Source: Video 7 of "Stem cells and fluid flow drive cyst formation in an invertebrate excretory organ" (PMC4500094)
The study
The authors use the flatworm Schmidtea mediterranea to compare planarian protonephridia (excretory tubules) with vertebrate kidney tubules. They knock down homologues of human kidney-disease and cilia genes by feeding worms dsRNA, and examine the tubules and cilia.

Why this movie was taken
It is one of a set of three matching recordings (control, DNAHβ-1 RNAi, LRRC50 RNAi) of cilia along the lateral body edge of the head, used to assess ciliary motion. This one is a DNAHβ-1(RNAi) worm; the gene is a homologue of a human primary ciliary dyskinesia gene, linked to the outer dynein arm of motile cilia. For these experiments worms received 8 dsRNA feedings. The live worm was held on a glass-bottom dish with a microfluidic device. Single panel, greyscale, DIC optics, 63× objective, no fluorescent marker. Images were captured at 250 frames per second (3.97 ms exposure); it is not stated whether the movie file keeps every frame. No clock or scale bar is printed.

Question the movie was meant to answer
How, if at all, do the cilia along the head edge move in a DNAHβ-1(RNAi) worm?

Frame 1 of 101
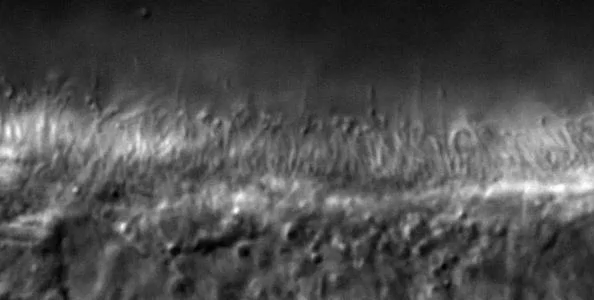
The epidermis at the head margin carries many motile cilia, seen here as a dense fringe projecting into the surrounding water, with granular tissue beneath. DIC contrast comes from refractive-index gradients, so neither dynein nor the knockdown itself is visible.

In planarians generally, each multiciliated epidermal cell bears many 9+2 cilia, about eighty per cell on the ventral side (PMC4799839). Axonemal dyneins slide neighbouring microtubule doublets past one another, and the axoneme's structural links convert that sliding into bending. Neighbouring cilia beat slightly out of phase, producing metachronal waves that move fluid and, on the ventral side, drive gliding over mucus. Outer dynein arms supply much of the power and set beat frequency. Knocking down DNAHβ-1 therefore probes whether cilia depleted of this outer-arm-linked component still beat, and how fast and how well coordinated.

The cilia are still present and crowded after eight feedings, so the knockdown has not stripped this edge of cilia. Their postures are disordered: many shafts stand upright, some lean together, and others curl into hooks or an arch near their tips. The matching control edge looks different, with cilia swept over in one direction as regular slanted tufts whose single shafts are hard to separate. Upright, individually resolved, hooked cilia therefore already point to slow or uncoordinated bending here, although one frame cannot show motion and focus may differ between the two worms.

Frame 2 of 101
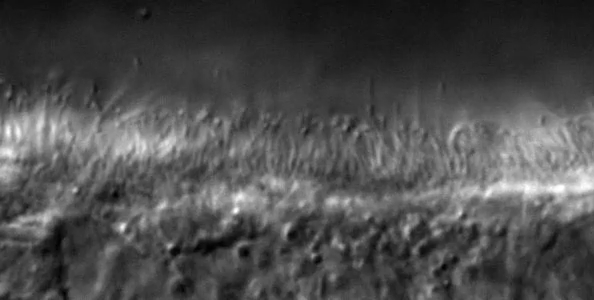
At least some cilia on this head edge change shape while the epidermis beneath them stays put, so this is local bending rather than the worm shifting. The clearest case is the arched cilium, or small bundle. Its base and near limb hold their position, while the distal part loosens from a tight, closed hook into a broader, more open curve whose far limb is no longer distinct. A shaft farther along the fringe also shows up more clearly as a straight, tilted rod. Most neighbouring shafts and tips barely change.

The opening hook probably reflects residual dynein-driven sliding, perhaps from inner arms or remaining outer arms, but elastic recoil or a push from neighbours or water could do the same. If every captured frame was kept, only about 4 ms passed. That short step still matters: in the matching control, one frame is enough to redraw most of the ciliary pattern, whereas most of this fringe looks the same as before. Slow bending is therefore the better reading, though one step cannot distinguish a beat from a twitch or reveal coordination.

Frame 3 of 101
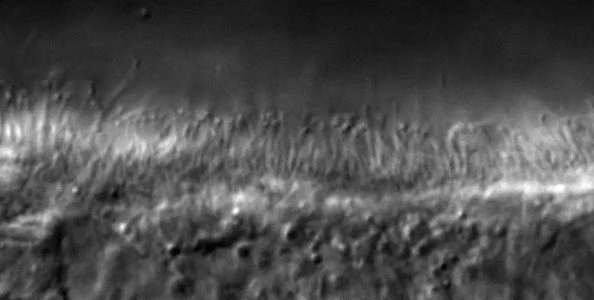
A few cilia keep bending while most of the fringe holds its posture, so activity over this step is patchy. Toward one end of the fringe, the tilted cilium now shows as a clearer, slightly steeper rod between the fringe and a small spot far out in the water that is probably its tip. That tip has hardly moved since the previous frame, so the cilium has not grown or reached farther; its shaft has probably straightened and come into the focal plane. The arched cilium or bundle also changes again: its near limb stays put while the top of the curve flattens and its distal part is redrawn.

In both cases the shaft beyond the base is what changes. That would fit dynein-driven sliding that still bends part of the axoneme, but passive recoil or drag from neighbours remains possible. Nearby tips and the epidermis barely shift, and no bend visibly passes from cilium to cilium. Over so short a step, that does not rule out a slow or metachronal beat.

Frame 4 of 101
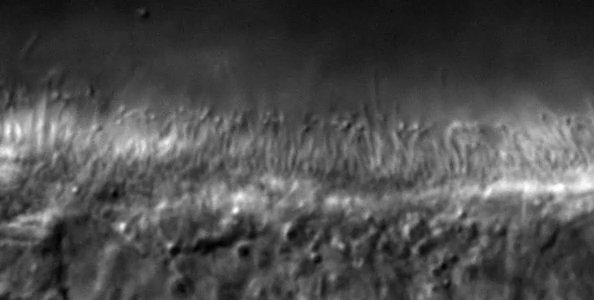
The long tilted cilium near one end of the fringe has made a fast excursion: its outer shaft and tip, which stood well out into the water one frame ago, are gone from view, leaving at most a faint blurred streak. A cilium cannot be resorbed this fast, so it has probably swung or folded out of the focal plane. The small spot beside its base was already there in the earlier frames, so it is probably a neighbour's tip and not the folded end of this cilium.

Bending this large and quick probably needs dynein activity, perhaps from inner arms or remaining outer arms, although elastic recoil is possible. Mid-fringe, a few shafts also stand out farther or lean differently, and the arched cilium keeps its base while its near limb begins to bow. Many adjacent tips barely move. Some cilia are therefore clearly mobile, but their neighbours do not visibly follow, which hints at patchy coordination without establishing it.

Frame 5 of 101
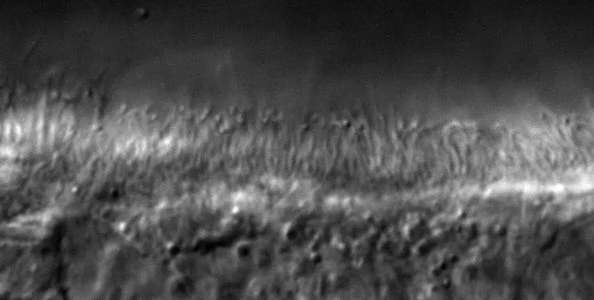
Different cilia are now moving through the focal plane, each on its own course. Near the end of the fringe where the long tilted cilium vanished, a steeper shaft comes into view. It differs from the lost one in tilt, curve and contrast, so it is more probably a neighbour swinging in than the same cilium returning. Mid-fringe, the tallest projecting shaft fades from view while those beside it keep their lean, which suggests that it left focus and did not retract.

The arched cilium or bundle gives the best continuous record. Its base is fixed, its near limb bows further into an S, and a second rounded end appears beyond the top of the curve. Since the first frame its shape has progressed in small steps without springing back, so this bend is slow and sustained. That fits residual dynein-driven sliding better than a single elastic recoil, although drag from neighbours could contribute.

Many tips between these cilia hold position. Over the same four steps the control fringe has already passed through about half a beat and looks entirely different. Motility persists here in at least some cilia, but it looks slower, and these few frames give neither a beat frequency nor a reliable test for a metachronal wave.

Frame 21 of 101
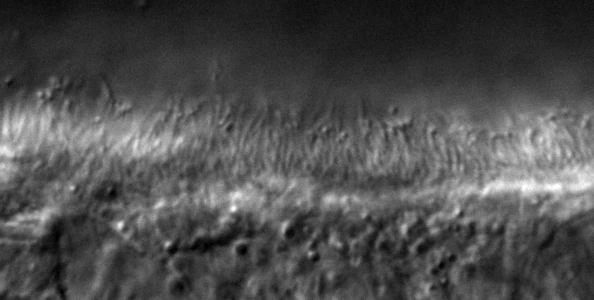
The cilia are still motile and have reorganised over this interval, while the epidermis and granules beneath them shift only slightly. The arched bundle has unfolded and is replaced by closely spaced, leaning shafts. The curled tips regroup along the fringe, and at one end the thin outer shafts take up new angles. This sustained change across many cilia makes active dynein-driven bending more likely than isolated recoil, probably powered by inner arms or remaining outer arms.

The individual steps are small: shafts mostly keep their lean from one frame to the next, and the arch needed more than ten frames to come apart. If every frame was kept, the interval lasted about 64 ms. In the matching control, the fringe returns to a similar pattern about every nine frames, a beat of roughly 27 Hz if every frame was kept. Here the pattern drifts away gradually and does not return after nine or ten frames, so these cilia have lost that fast, regular beat. Gradual bending fits weakened outer-arm drive, although the movie does not show which arms remain. Neighbouring patches lean differently and show no clear travelling wave.

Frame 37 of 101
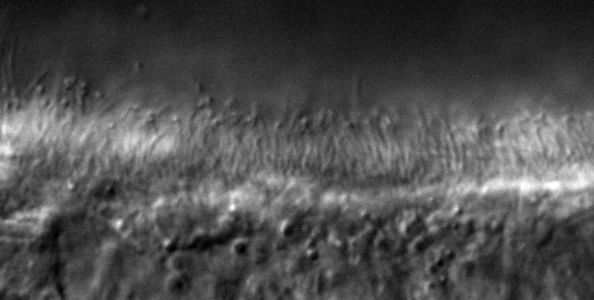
The cilia keep bending from fixed bases, and the fringe keeps its height and density, so motility is sustained rather than dying away after a brief twitch. Toward one end, the outer shafts, short and curled at the previous frame, extend into the water as hooked or slanted rods and then change angle over successive frames; long, thin, upright shafts now stand at the far end. The underlying granules drift toward the water by only about 3% of the fringe height, so worm movement cannot explain this. Residual dynein-driven sliding is the likeliest cause.

Near the opposite end, a few adjacent shafts lie parallel and change only slightly over the last few frames. Neighbours may share a lean through basal-body alignment or fluid coupling, yet I see no wave travelling to the next patch.

The bending remains slow. After four frames, about half a control beat, this fringe still partly resembles its earlier pattern, whereas the control's resemblance has gone. After nine frames the control has come back into phase and this fringe has not. No regular cycle is therefore apparent in these cilia, in keeping with reduced outer-arm drive.

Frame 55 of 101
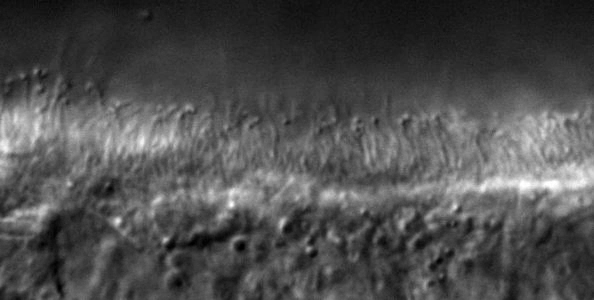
The cilia remain motile, with no sign of fading since the previous frame. Over roughly 70 ms, if every frame was kept, the fringe keeps its density and most of its height while its posture is rearranged, and the epidermis and granules drift only slightly toward the water. At one end, a single outer cilium extends over about six frames into a long slanted rod, holds that pose for a couple of frames, then swings upright and drops out of focus within two more. By the end, straighter outer shafts stand there, crowned by dark spots that are probably hooked tips seen partly end-on. In the adjoining patch, slanted shafts have become steeper, and mid-fringe, hooked shafts now stand near where straighter parallel ones had been.

The slow extension and quicker swing look like active bending, probably powered by inner arms or remaining outer arms. The axonemes can therefore still make brisk movements; what is missing is regular repetition. The interval covers nearly two control beats, yet the fringe as a whole does not return to its earlier pattern at the control's period.

Adjacent shafts may share a posture, which suggests local coupling, but I cannot follow a wave between patches.

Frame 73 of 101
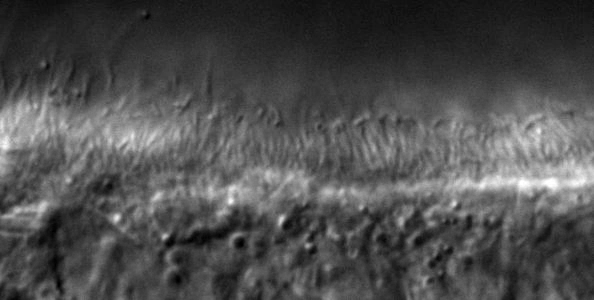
The cilia are still bending, and the fringe has not thinned or collapsed: the shafts remain dense over an epidermis that drifts toward the water by only about 5% of the fringe height, so there is no sign of run-down. At one end, an outer cilium or small bundle arches over, then stands out as a long slanted rod, and by the current frame has largely left view. That sequence, about 16 ms if every frame was kept, suggests the axoneme unbending and then swinging out of the focal plane. Residual dynein activity, perhaps from inner arms or remaining outer arms, is the likeliest driver.

Mid-fringe, a patch of shafts keeps a parallel lean with tips hooked over, changing much less during the same moments. Neighbours there seem to share orientation, while the outer cilia take up different postures. Control cilia do not show this mixture: along their edge, all sweep repeatedly, and slanted tufts travel from one patch to the next. The uneven activity here therefore probably reflects poor coordination after knockdown, although with one worm per condition, depth and viewing angle could add to the difference. I still cannot follow a metachronal wave between patches.

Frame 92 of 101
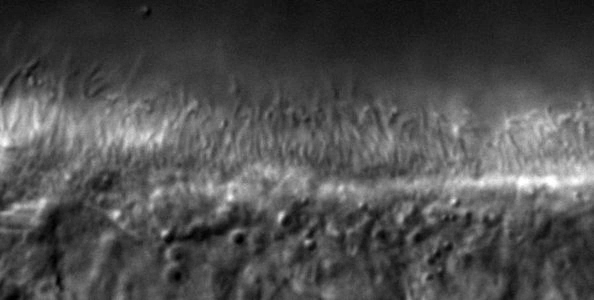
The cilia are still motile, and two neighbouring groups have bent apart. Toward one end, where the fringe was continuous at the previous frame, the shafts have parted over the last ten frames or so into a cleft between a loose, arched group and a dense block of leaning cilia. The epidermis below is intact, with only its slow drift, so cilia have probably leaned away or out of focus rather than been lost. Over the last 16 ms or so, if every frame was kept, shafts at the block's edge fan into the cleft, while its top hardly moves.

Mid-fringe, many of the hooked, parallel shafts have given way to straighter ones, so that patch was not stalled. Residual dynein activity probably drives this.

The cleft could be the boundary between two groups at different phases, perhaps the trough of a metachronal wave, or a sign of poor coordination after knockdown. In the control, tufts move along the edge within a few frames. This gap hardly shifts over a longer time, which favours poor coordination. The fringe also still shows no return to an earlier pattern at the control's nine-frame period.

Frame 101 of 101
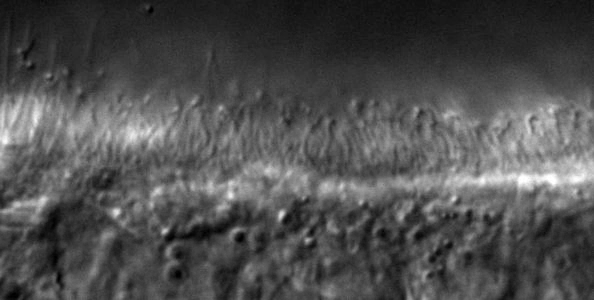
The cilia are still moving at the end of the recording, and the cleft has closed as shafts on both sides bent into it. The gap was still open about 16 ms before the last frame, if every frame was kept. Curved shafts then filled it from the sides, leaving a shallow notch while the epidermis barely moved. This confirms that the cilia had moved aside rather than been lost. The cleft closed roughly in place, which weakens my suggestion of a wave trough travelling along the edge, although a wave running toward or away from the viewer remains possible.

Many mid-fringe shafts have changed from a straighter lean to bowed shapes with hooked tips, and nearer the opposite end a thin, tall pair has come into focus well above its neighbours. Such bends fit residual dynein-driven sliding, probably by inner arms or remaining outer arms.

DNAHβ-1 knockdown therefore left motile cilia here, but they do not beat as control cilia do. The control edge repeats a fast beat, about 27 Hz if every frame was kept, with tufts travelling along it. This edge shows no such repeat, changes more slowly, and its shafts move in step only with their immediate neighbours.

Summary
Multiciliated epidermal cells line the head edge. Axonemal dyneins slide microtubule doublets in each cilium, and anchoring at the base turns sliding into bending. If every frame was kept, the movie lasts about 0.4 s, enough for roughly eleven beats in the matching control recording (about 27 Hz).

The cilia formed a dense, motile fringe throughout, with no sign of run-down, but kept no regular beat. At the start (frames 1–5, about 16 ms), an arched cilium or bundle opened in small progressive steps. By frame 21 (about 80 ms), the arch had given way to leaning shafts. Between frames 40 and 48, one outer cilium extended slowly, then swung away within two or three frames. Around frame 73 (about 290 ms), parallel mid-fringe shafts had hooked tips, many straighter by frame 92. A cleft that opened by frame 92 (about 365 ms) had closed by frame 101, so cilia had moved aside, not been lost.

The tissue drifts toward the water, but ciliary shapes change much faster than this and independently of it. Residual dynein activity, from inner arms or remaining outer arms, probably drives them.

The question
Largely answered for these recordings. Cilia in this DNAHβ-1(RNAi) worm are present and motile, but their motion is slower, irregular and poorly coordinated compared with the control.

In the control, ciliary motion has a clear peak at about eleven cycles per movie, the pattern recurs every nine frames or so, and slanted tufts travel along the edge. In the knockdown there is no such peak. About 60% of the motion lies below roughly 12 Hz, and the pattern changes gradually without recurring at the control's period. At beat-rate frequencies, shafts move together only across about a tenth of the fringe height, roughly one neighbour; in the control, half the correlation survives over about twenty pixels, some four times farther. If frames were dropped, the absolute rates would change, but the contrast between the matched files would hold if both were sampled alike. The LRRC50(RNAi) recording is more severe, with most cilia nearly still and only some patches moving.

In other planarian work, silencing the outer-arm component IC2 removed outer arms and reduced beat frequency and metachronal synchrony (PMC10002865), so this pattern fits weakened outer-arm drive. One worm per condition, possible differences in focus and angle, and the unmeasured extent of knockdown limit the claim. A stroke amplitude and single-cilium beat period were not obtained.

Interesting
1. The epidermis and granules drift toward the water by about a fifth of the fringe height, slowly at first and mostly after frame 21, with a smaller shift along the edge. Slow body-wall muscle activity, residual gliding or stage drift could cause this. The control tissue also drifts, mainly along its edge, so this is not evidence of a knockdown effect. Tracking tissue against fixed device walls, with and without muscle relaxation, would test the cause.

2. A small particle beyond the fringe moves outward over about the first twenty frames, then comes back, and ends close to where it began. If free, it suggests weak net flow there, as uncoordinated cilia would give; it could instead be tethered by mucus, or lie outside the flow. Confidence is low, since the control has no comparable particle. Bead tracking in control and RNAi worms would test this.

3. A thin, tall shaft recurs at nearly the same site, most clearly in frames 12–26, 64–82 and 98–101, well above its neighbours. It can stay roughly upright in focus for 15 frames or more, longer than a whole control beat. It could be a longer, perhaps sensory, cilium, or an ordinary cilium moving slowly. Confidence is low, since its identity between appearances is unproven. Electron microscopy or cilia labelling of the margin would distinguish these.

